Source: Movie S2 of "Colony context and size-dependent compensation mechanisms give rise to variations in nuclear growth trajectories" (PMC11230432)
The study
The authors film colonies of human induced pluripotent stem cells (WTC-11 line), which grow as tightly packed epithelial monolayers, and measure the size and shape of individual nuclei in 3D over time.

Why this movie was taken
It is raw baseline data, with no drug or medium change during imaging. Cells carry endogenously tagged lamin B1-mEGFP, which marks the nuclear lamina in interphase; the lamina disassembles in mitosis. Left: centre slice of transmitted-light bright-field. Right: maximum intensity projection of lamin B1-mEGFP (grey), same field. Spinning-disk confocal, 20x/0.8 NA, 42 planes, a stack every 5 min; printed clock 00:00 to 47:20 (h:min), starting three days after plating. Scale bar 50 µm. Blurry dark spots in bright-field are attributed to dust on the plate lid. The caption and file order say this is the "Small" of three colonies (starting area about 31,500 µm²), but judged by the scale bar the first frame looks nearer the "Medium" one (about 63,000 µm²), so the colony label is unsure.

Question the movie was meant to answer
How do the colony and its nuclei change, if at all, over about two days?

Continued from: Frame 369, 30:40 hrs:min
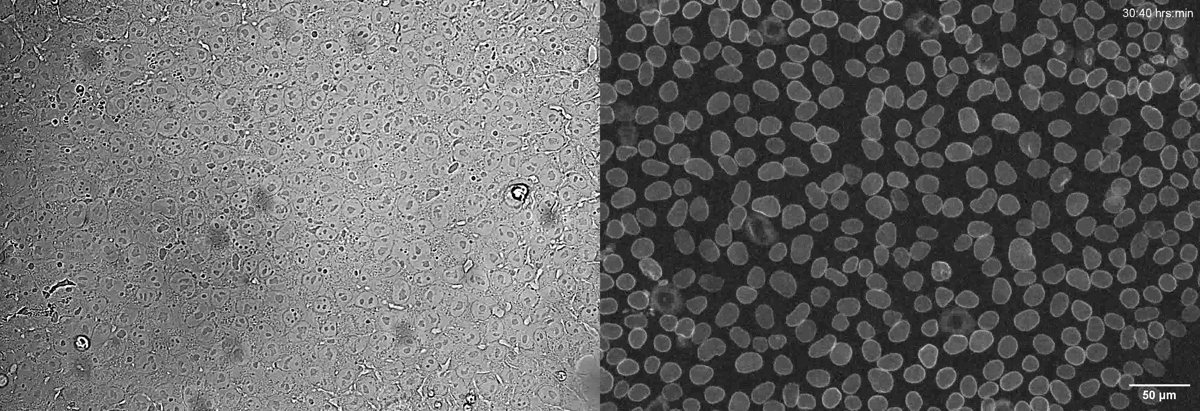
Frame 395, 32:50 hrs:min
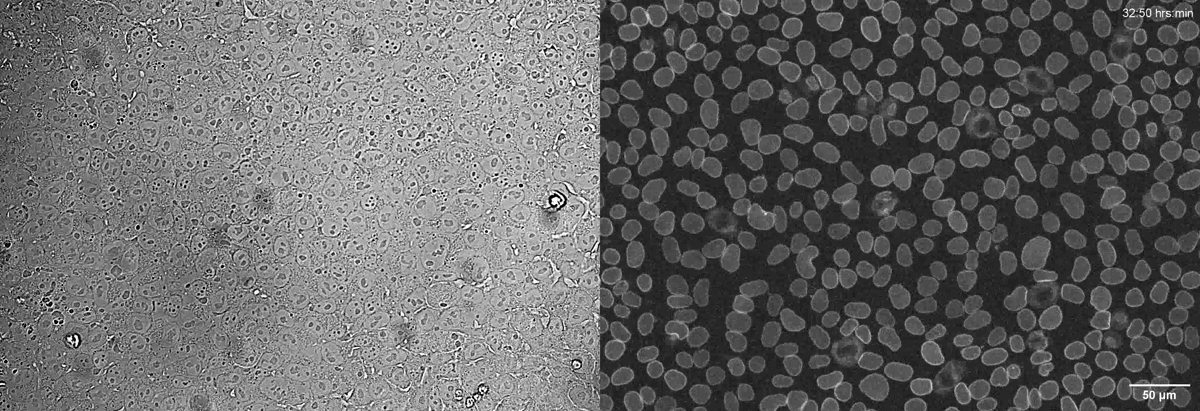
The sheet is still spreading while a burst of divisions passes through its middle and blebbed flank. At 31:00 several ring-like lamin B1 hazes stand there, and most have become paired faint patches or small nuclei within 25–45 minutes. One nucleus shows the sequence clearly: bright and crumpled at 31:45, a haze by 32:05, paired patches by 32:30 and two small nuclei by 32:50.

Beside it, a nucleus about twice its neighbours' projected area keeps a closed lamina throughout. In the companion movies of this colony its volume is at or above the top of the scale, 1,200 µm³, while its height is ordinary, so it is truly large and not just flattened. It may carry extra DNA from a failed division, or may be late in interphase.

On the opposite flank, the branched cleft disappears and dark granules spread around its site, with lamin fragments beside them. This supports a dying cell breaking up, with neighbours sealing the space.

Cells fill the remaining bay on the blebbed flank, and the refractile body there rides outward about 30 µm. The crowded small nuclei at its upper border become better spaced, probably through this stretching plus post-mitotic growth.

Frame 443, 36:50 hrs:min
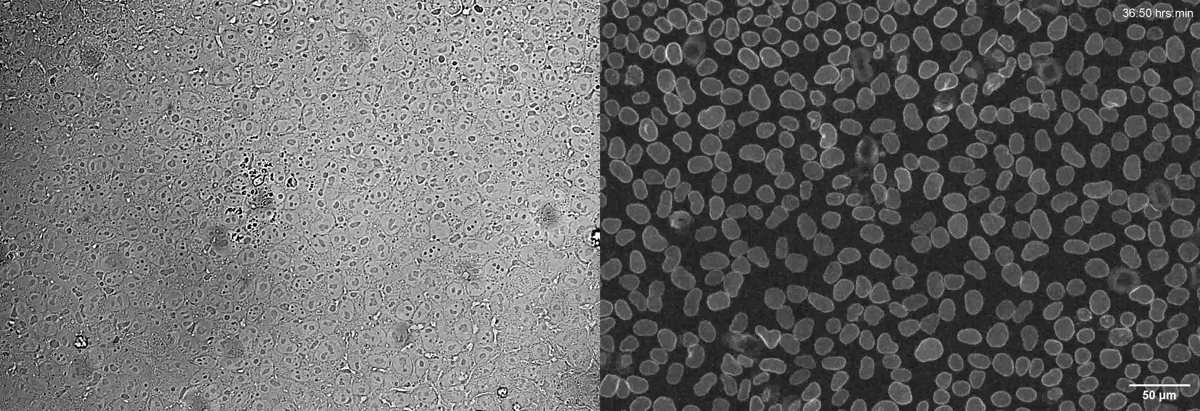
The sheet keeps spreading on the blebbed flank while its interior divides and clears another dying cell. Around the upper middle, lamin B1 fragments and dark granules are both present by 34:55, and the debris is densely branched by 35:15. It becomes separate granules scattered over about 50 µm by 36:50, with no gap opening. This matches the earlier apoptotic break-ups, with neighbours probably taking up fragments. A nucleus beside this site crumples at 33:35, is a haze at 33:55 and leaves two small nuclei by 34:35, so it divided normally and the debris probably came from another cell.

Two ring-like hazes beside the debris at 35:30 give way to small nuclei by 36:10, so division continues next to death. Small nuclei also cluster at the lower blebbed flank by 36:50, probably recent daughters.

The unusually large nucleus enters mitosis after all: it crumples at 33:55, its lamin becomes a haze about 35 µm wide from 34:05 to 34:55, and at least two rough nuclei replace it by 35:35. At well over an hour this is slower than its neighbours, as might be expected with extra chromosomes.

The margin's refractile body rides outward about 35 µm to the edge of view, and cells now fill the former bay.

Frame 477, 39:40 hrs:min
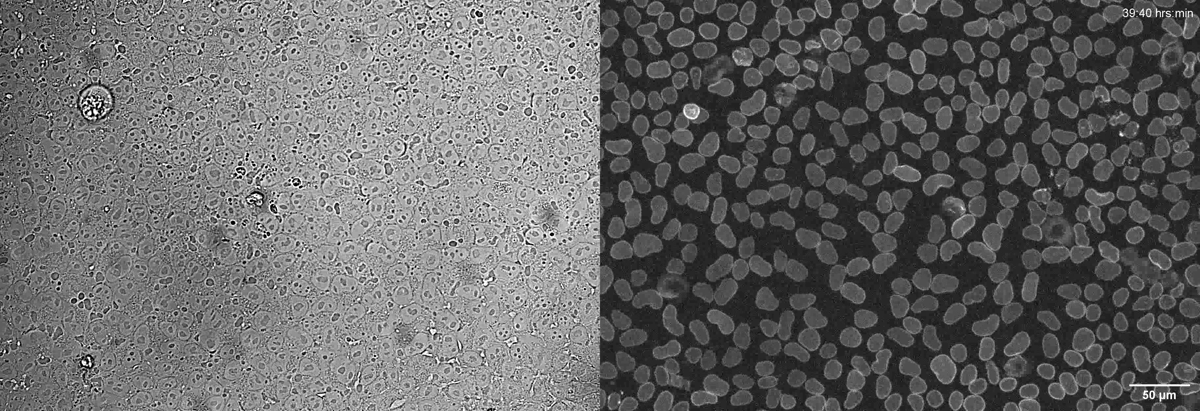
One cell on the flank opposite the blebbed cells rounds up whole instead of fragmenting. Its nucleus, already much larger than most neighbours, has an ordinary rim at 38:15, turns very bright by 38:45 and shrinks by 38:55 to a folded sphere about 15 µm wide, probably because the lamina packs into a smaller area. At 38:40 fine clefts outline this broad, flat cell; by 38:50 it is a granular sphere just under 30 µm across, which persists at 39:40. The cell has therefore pulled in from the sheet more than swollen, so it is probably dying and being squeezed out.

Branched clefts spread between its neighbours at 38:45 and mostly vanish by 39:10. Similar clefts on the blebbed flank from 37:05 to 37:25 surround a nucleus that brightens and shrinks beside new dark granules. In both places a failing cell may contract and tug on its neighbours until junctions gape and then reseal.

In the upper middle, two neighbouring lamin B1 rings at 37:45 become roughly four small nuclei by 39:10, near older debris whose granules dwindle to one refractile body. The sheet now fills nearly the whole field.

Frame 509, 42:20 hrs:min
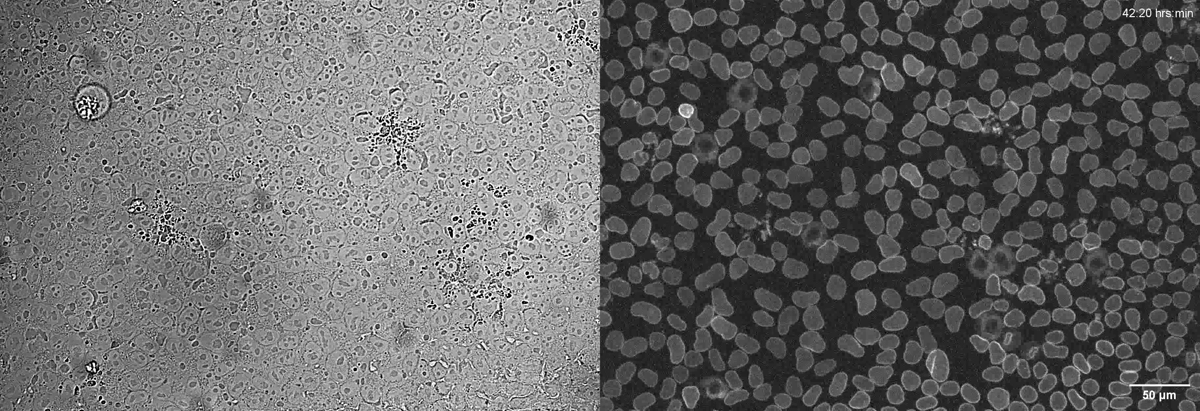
Cells are dying in quick succession, mainly in the middle and on the blebbed cells' flank, while many neighbours enter mitosis. Dying cells repeat one order: lamin B1 brightens or fragments, and dark granules spread within about half an hour. On that flank, bright lamin at 39:55 precedes granules at 40:20, and at a second site just below, bright lamin at 40:50 precedes granules by 41:10. In the upper middle, fragments at 41:25 precede granules at 41:55. This fits apoptotic lamina cleavage before the cell breaks up, and the sheet again stays closed. Crowding could trigger the cluster, but that is a guess.

By 42:20 roughly eight or nine ring-like lamin B1 hazes are scattered about, more than at 39:40, some beside debris. Nuclei at the lower blebbed flank are smaller and tighter than those in the middle, probably from recent division plus squeezing.

The rounded body on the opposite flank keeps its outline and compact, bright nucleus throughout. It does not burst, which favours an intact dying cell sitting above the sheet.

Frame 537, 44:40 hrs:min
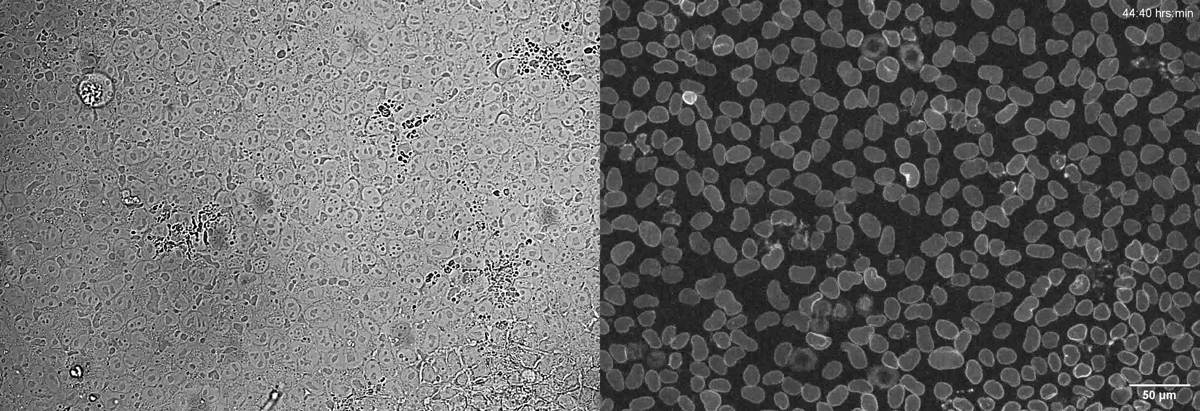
Division and death continue side by side, and cells of the lower blebbed flank suddenly draw apart over a wide area. Only scattered streaks are present there until about 44:30; by 44:40 branched clefts form a network well over 100 µm wide, above small, crowded nuclei, and a pale, rounded body emerges within it. Opening this fast suggests a pulse of contraction that pulls junctions apart, perhaps begun by a cell rounding up as near 38:45, although the nuclei show no open hole.

Two adjacent lamin B1 rings at 42:20 give way to small rimmed nuclei by 42:45. Another nucleus indents by 43:05, folds at 43:30, crumples brightly at 43:55, becomes a haze by 44:15 and leaves paired compact patches by 44:40. A bright, kidney-shaped nucleus is still closed at 44:40 but has become brighter and more deeply indented, as others did before mitosis. One unusually large nucleus also remains closed.

Bright lamin fragments at 44:15 precede denser granules at the middle debris by 44:40, probably another apoptotic cell.

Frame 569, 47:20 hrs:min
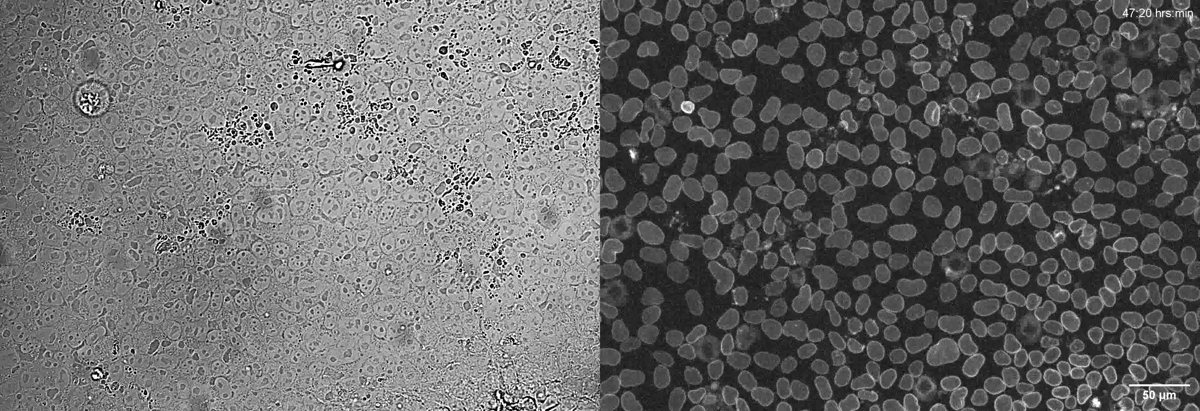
Death is spreading through the colony, while neighbouring cells still divide. In the upper middle one cell probably dies during mitosis: its folded nucleus at 45:00 becomes a ring-like lamin B1 haze from 45:15 to 45:40, the haze contracts, and by 45:50 a refractile body stands there with lamin smeared through it, breaking into branched debris by 46:20. Nearby, lamin fragments at 46:00 precede dark granules by 46:55, and on the opposite flank a nucleus turns bright at 46:45 and granules follow by 47:05. Several patches persist together by 47:20, so new deaths probably outpace clearance, although nuclei still surround the debris.

The kidney-shaped nucleus crumples at 45:00, is a haze around a dark centre by 45:20, paired patches by 45:40 and two small, crumpled nuclei by 46:00.

The wide cleft network peaks at 44:45 and closes by about 45:10, leaving a rounded, granular cell within it, so the loosening was reversible. Dark texture returns at the lower border from 46:25. The rounded body with its compact nucleus and the unusually large closed nucleus persist.

Over two days, the colony has filled the field through spreading and division, with death becoming conspicuous late.

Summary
These stem cells form an epithelial sheet held together by junctions. Edge crawling and contraction reshape it, while each dividing nucleus dismantles and rebuilds its lamin B1 lamina. At 00:00 the compact colony had about 180 nuclei and a few mitotic hazes. Its margins first alternated between advance and retreat: the lower end pulled in by 05:30, squeezing nuclei, and re-extended by 10:40, when they separated and rounded. Spreading then dominated, apart from local retreats such as that near 20:25, where two border cells rounded up to divide. By about 32:00–34:00 the sheet nearly filled the field.

Divisions never stopped but came in loose waves: new nuclei appeared most often at about 04:00–06:00, 18:00–21:00 and 31:00–36:00, with lulls between. Waves about 14 hours apart suggest cells partly in step, roughly one cell cycle per wave. A typical lamina cycle, from crumpled nucleus through haze to two small rimmed nuclei, took about 40–60 minutes. Scattered cells died, probably by apoptosis, with bright or fragmented lamin often preceding dark granules. Early debris thinned without lasting gaps, probably through uptake by neighbours. After about 40:00 death sites multiplied, and several debris patches persisted at 47:20.

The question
Both change. The colony expands from an isolated island covering about a third of the field (00:00), through a broad sheet with margins still visible (17:10, 25:20), to nearly fill the view. Segmented nuclei in view rise from about 180 to 425 by 24:00, fall to about 365 near 32:00 as the sheet spreads and cells leave the field, and reach about 445 at 47:20, so total growth cannot be counted.

Nuclei start small after mitosis, enlarge and smooth, and deform reversibly with crowding. The population also shifts. In the companion height movie of this colony, nuclei flatten as the sheet spreads: median height drops from the middle of the scale at 00:00 to about a tenth of it at 40:00, perhaps from 7–8 to 5 µm if the scale is the 4–11 µm given for the sister colonies, then rises slightly. Projected area dips near 06:00, grows about 40% above its start by 32:00, and shrinks again. Median volume, by contrast, falls and recovers with the early division waves, recovers less after the last, and shows no comparable steady trend. The small, tight nuclei of the lower blebbed flank at 47:20 stand taller than those elsewhere, as expected from crowding. Flattening probably explains much of the fainter late rims, though bleaching could contribute.

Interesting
Late deaths cluster in space and time (39:55–42:20, 45:50–47:20), and at least one cell went from a mitotic haze straight to a refractile body (45:15–45:50). Dying cells may affect neighbours, or crowding, depleted medium or cumulative light may stress them together. The clustering looks convincing; its cause is unknown. Caspase reporters, spatial statistics, refreshed medium and reduced illumination could separate these.

Branched clefts open and close within about half an hour around failing or rounding cells (30:40, 37:05–37:25, 38:45); a network well over 100 µm wide opened between 44:30 and 44:45 and closed by about 45:10, leaving a rounded cell within it. A dying cell may contract and strain its neighbours' junctions. I am fairly sure the clefts are reversible and linked to such cells, less sure they are junctional. E-cadherin and ZO-1 imaging with myosin inhibition would test this.

Unusually large nuclei reach at least 1,200 µm³ without unusual height, so they are truly large. One stayed closed to 33:45, then spent well over an hour in mitosis with a very wide haze; another stayed closed from 44:00 to 47:20; the nucleus of the cell that rounded up at 38:45 was also large, though its volume was not available. They may be polyploid or simply late in the cycle. The slow mitosis favours extra chromosomes, with moderate confidence. DNA quantification, FUCCI and lineage tracking would decide.

